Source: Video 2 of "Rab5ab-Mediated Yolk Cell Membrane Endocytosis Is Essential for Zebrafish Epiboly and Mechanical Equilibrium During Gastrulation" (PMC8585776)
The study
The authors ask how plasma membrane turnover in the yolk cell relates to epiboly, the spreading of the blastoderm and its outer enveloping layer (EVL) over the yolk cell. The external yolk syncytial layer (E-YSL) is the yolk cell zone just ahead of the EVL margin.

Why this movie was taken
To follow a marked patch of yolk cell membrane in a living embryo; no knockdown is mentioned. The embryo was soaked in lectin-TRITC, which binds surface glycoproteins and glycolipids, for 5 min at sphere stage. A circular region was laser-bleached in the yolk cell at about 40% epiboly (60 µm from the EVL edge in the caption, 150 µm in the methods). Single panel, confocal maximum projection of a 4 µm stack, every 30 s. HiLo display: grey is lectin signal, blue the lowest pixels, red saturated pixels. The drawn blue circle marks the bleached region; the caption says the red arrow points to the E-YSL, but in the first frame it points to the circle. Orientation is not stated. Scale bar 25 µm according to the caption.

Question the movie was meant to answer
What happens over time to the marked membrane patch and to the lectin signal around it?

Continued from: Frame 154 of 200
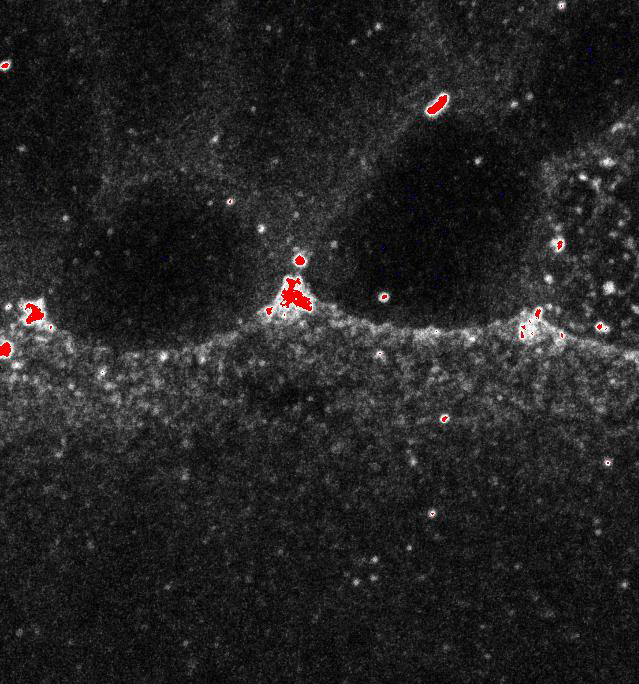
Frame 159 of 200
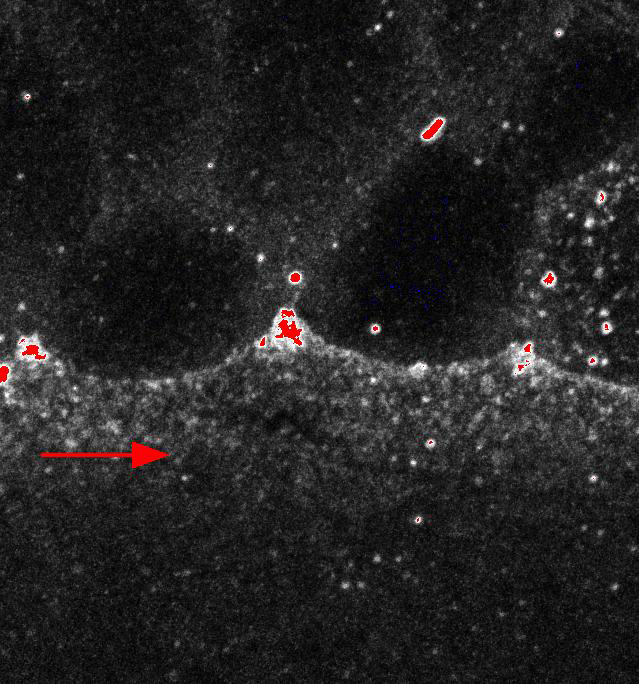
The E-YSL has reduced the marked membrane to a thin remnant while still carrying it vegetally behind the shortening zone's outer border. In 2.5 minutes the EVL edge advances by about a third of the original patch width and the remnant moves roughly 70% as far. A punctum near the band's vegetal border moves about two-thirds as far, and those beyond it from half to almost nothing, so compression still probably spans this border. The remnant is now a narrow, slightly oblique dark streak among coarse lectin signal. Its sharpness varies from frame to frame, so folding or overlap by bright structures is as plausible as membrane removal, and uptake is still not seen.

The bright body behind the nearest EVL junction now follows at about half the junction's speed; the gap widens, and a faint strand spans it. It may be trailing membrane drawn out on a tether, or a loose body dragged past the cells.

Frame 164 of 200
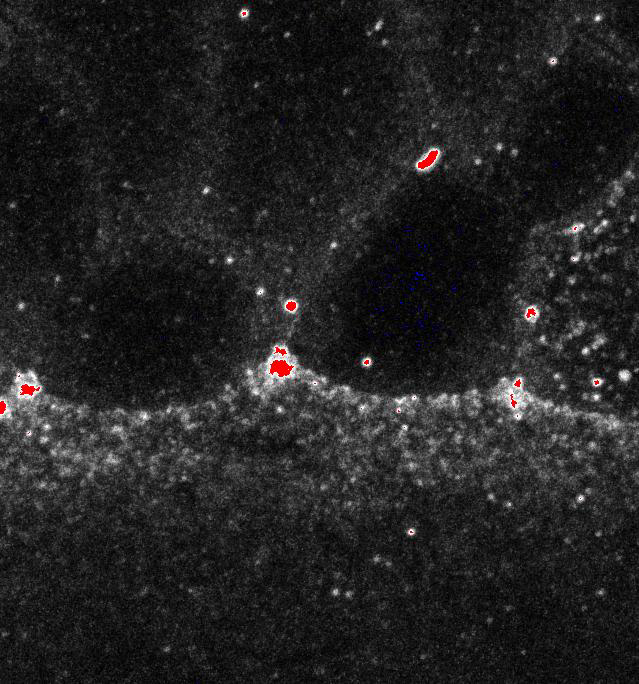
The E-YSL keeps gathering yolk surface ahead of the EVL, and the marked membrane remains compacted inside it without visible uptake. In 2.5 minutes the EVL edge again advances by about a third of the original patch width. The remnant, now a faint streak lying nearly along the margin, moves roughly 70-80% as far and so ends closer to the EVL. Puncta near the band's vegetal border move about 60% as far, those beyond it from about a third to almost nothing, keeping the compression across this border. The remnant's contrast flickers and ends weaker, so overlap by lectin-rich folds or vesicles remains as likely as removal by endocytosis.

The EVL margin straightens in this interval: both nearby junctions advance about a fifth more than the cell middles, so the scallops lose depth, perhaps as tension evens out along the margin.

The bright body behind the nearest EVL junction now moves about three-quarters as fast as the junction, and the connecting strand persists. Other markers within the EVL advance at roughly 70-95% of junction speed, so the body may now be carried with the sheet; the strand could be a tether or simply the labelled border between two EVL cells.

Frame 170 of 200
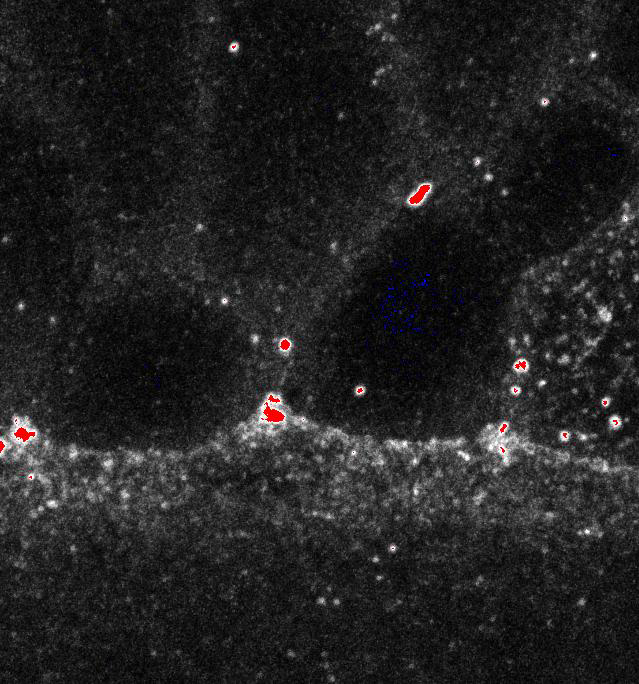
The EVL advances steadily while the yolk surface ahead of it shortens, so compression continues across the E-YSL's outer border. In three minutes, cell middles move by about 40% of the original patch width. A yolk punctum just beyond the E-YSL moves vegetally just over a third as far, and more distant ones about a fifth or less, so the strip between that first punctum and the EVL loses roughly a fifth of its length. These outer puncta also slip along the margin as far as they move vegetally, or farther.

The marked membrane survives as a faint, irregular streak among coarse lectin signal, moving roughly three-quarters as far as the EVL. It neither clearly refills nor disappears, and its uptake is still not visible.

Behind the nearest junction, the bright body, still strand-linked, and a rod-like body farther back move roughly 80% and 75% as far as the junction. This suggests marginal EVL cells may be stretching animal-vegetally, but another marker near the next junction moves faster, so stretching is not uniform.

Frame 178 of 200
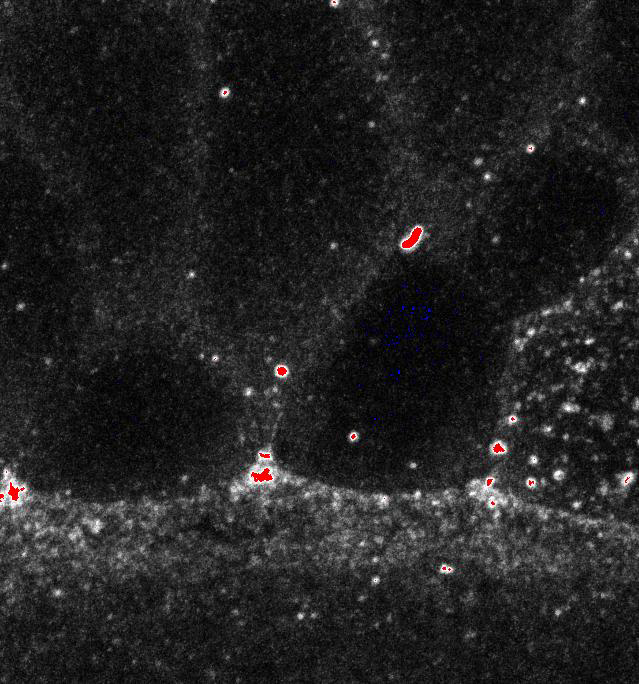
The EVL keeps drawing toward the vegetal pole at an unchanged pace, its cell middles gaining about half the original patch width in four minutes, while the yolk surface ahead keeps shortening. A yolk punctum just beyond the E-YSL moves about 60% as far, nearer than its neighbours farther out, which move a fifth to a third as far and slip more along the margin. The E-YSL stays about as wide, so it probably gathers new surface as fast as its membrane is compacted or removed.

The marked membrane is now at most a faint dark streak within the coarse lectin signal, with neither clear recovery nor visible uptake.

The bright body behind the nearest junction moves less than half as far as the junction, while puncta beside it overtake it. This weakens the earlier idea that it travels with the sheet; the persistent strand could still be a tether or cell border. Other EVL markers farther back move at 70–80% of junction speed, supporting animal-vegetal stretching of marginal cells, but a bright body along the next cell border outruns its junction, so it moves independently.

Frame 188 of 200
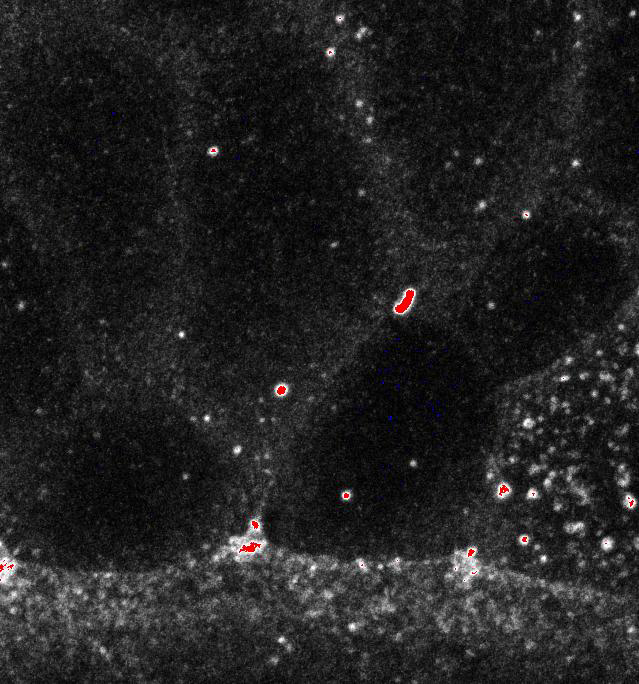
The EVL keeps advancing at a steady pace, its edge gaining roughly 60% of the original patch width in five minutes, and the yolk surface ahead keeps being compressed. A yolk punctum that starts just beyond the E-YSL moves about 70% as far and ends near the band's vegetal border, while one farther out moves about a third as far. The strip between the first punctum and the EVL loses about a fifth of its length, yet the E-YSL stays about as wide, so it still gathers new surface.

The marked membrane can no longer be told from the coarse lectin signal, through compaction, mixing, overlap or uptake. A bright E-YSL body vegetal to the next EVL junction fades within two minutes; it could have internalised, detached or left the slab.

Most EVL markers move 70–90% as far as the junctions, consistent with animal-vegetal stretching. The strand-linked body moves only a quarter as far, and the one along the next border now lags its junction instead of outrunning it, so both move irregularly.

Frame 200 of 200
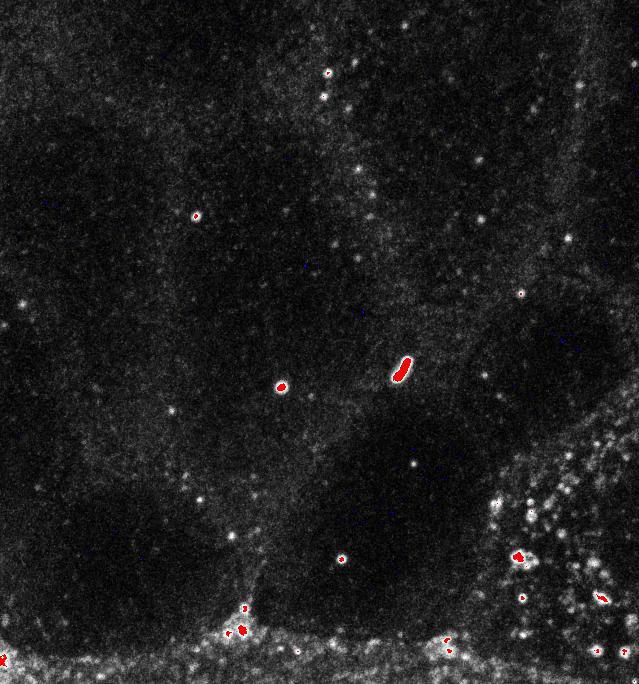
The EVL is still advancing steadily in the last six minutes, with its edge gaining nearly four-fifths of the original patch width. The marginal cells appear to be changing shape: the border between the two nearest junctions shortens by about 5%, while EVL markers far behind it mostly move 70-95% as far as the junctions and nearer ones nearly keep pace. This fits narrowing along the margin with modest animal-vegetal stretching, though markers vary. Cell middles and junctions now advance together, so the margin keeps its shape.

The strand-linked body has stopped as neighbouring puncta pass it, so the earlier idea that it travels with the sheet now looks wrong; it probably lies in another layer, and the strand is more likely a cell border.

The E-YSL's outer border leaves the field, so its width and the compression ahead can no longer be judged. Overall, the marked membrane stayed distinct, joined the E-YSL and was compacted there until unrecognisable. That is compatible with local endocytosis, but folding, mixing and overlap remain possible, and no uptake was seen directly.

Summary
The yolk cell's surface membrane converges on the E-YSL and shortens there ahead of the advancing EVL, probably through E-YSL cortical contraction known from other work; push from the EVL is not excluded. For about 43 min the bleached membrane patch kept its area and stayed nearly empty, so labelled glycoproteins exchanged little, while it crept about 30% of its width animalward, as yolk cortical actomyosin flow is known to do (PMC12912265). A lectin-rich, punctate band, the E-YSL, became obvious by then, its puncta already moving vegetally, and the EVL edge appeared at about 48 min. The EVL then advanced steadily, by about an eighth of a patch width per minute. Vegetal movement was greatest at the EVL edge and fell to almost nothing far out, with the steepest compression around the E-YSL's vegetal border. The patch reversed at about 49 min and began shortening before the band reached it at around 60 min. It then shrank as coarse lectin texture surrounded it, was a thin streak by 79 min and was unrecognisable by 93.5 min. The band narrowed by about a fifth by 65 min, then stayed about as wide while trackable, so it probably gathered new surface as existing membrane was compacted or removed.

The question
The movie answers this partly. The marked membrane persists outside the E-YSL (frames 1–97), shortens from its animal side while its vegetal border stays put (104–131), flattens within the band (131–149), and shrinks to a streak (159–164) that is lost by frame 188. Lectin signal stays dim over the distant yolk but is coarse and bright in the E-YSL, and brightest at EVL junctions. Loss of the patch within the E-YSL is compatible with local endocytosis. Folding, mixing across its shortened borders, and overlap by labelled structures could also erase it. Bleached vesicles would be invisible, the thin projection cannot separate surface from interior, and no uptake was seen directly.

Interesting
In the outer E-YSL, lectin signal rises about as much as the measured compression predicts (two- to threefold). Nearer the EVL, compression predicts six- to eightfold, but signal stays below threefold. Label probably leaves the imaged slab there, by endocytosis to deeper levels or by folding out of it; this assumes steady flow. I am moderately sure of the shortfall, less of the cause. Deeper stacks with an endosome marker would test it.

One marginal EVL cell holds many lectin-positive puncta while its neighbours look nearly empty (frames 136–200). It may endocytose more or be stressed, or it may lie at a different depth. The difference is clear but its cause is not; endosome and cell-death markers would help.

Between frames 86 and 136 the patch and the yolk surface around it slip along the margin by most of a patch width, about four times as far as distant puncta. From frame 111 they also slip about three times as far as the nearest EVL junction. The surface just outside the E-YSL is therefore sheared on both sides. I am fairly sure of the motion, less of the cause; imaging cortical actin and myosin, and cutting the cortex by laser, would test it.

EVL scallops lose about 60% of their depth between frames 140 and 188, and the two nearest cell margins narrow by very roughly 16% and 8% between frames 136 and 200. Tension may be evening out while cells narrow unequally. I am moderately sure; junctional labelling and laser cuts along the margin would test it.

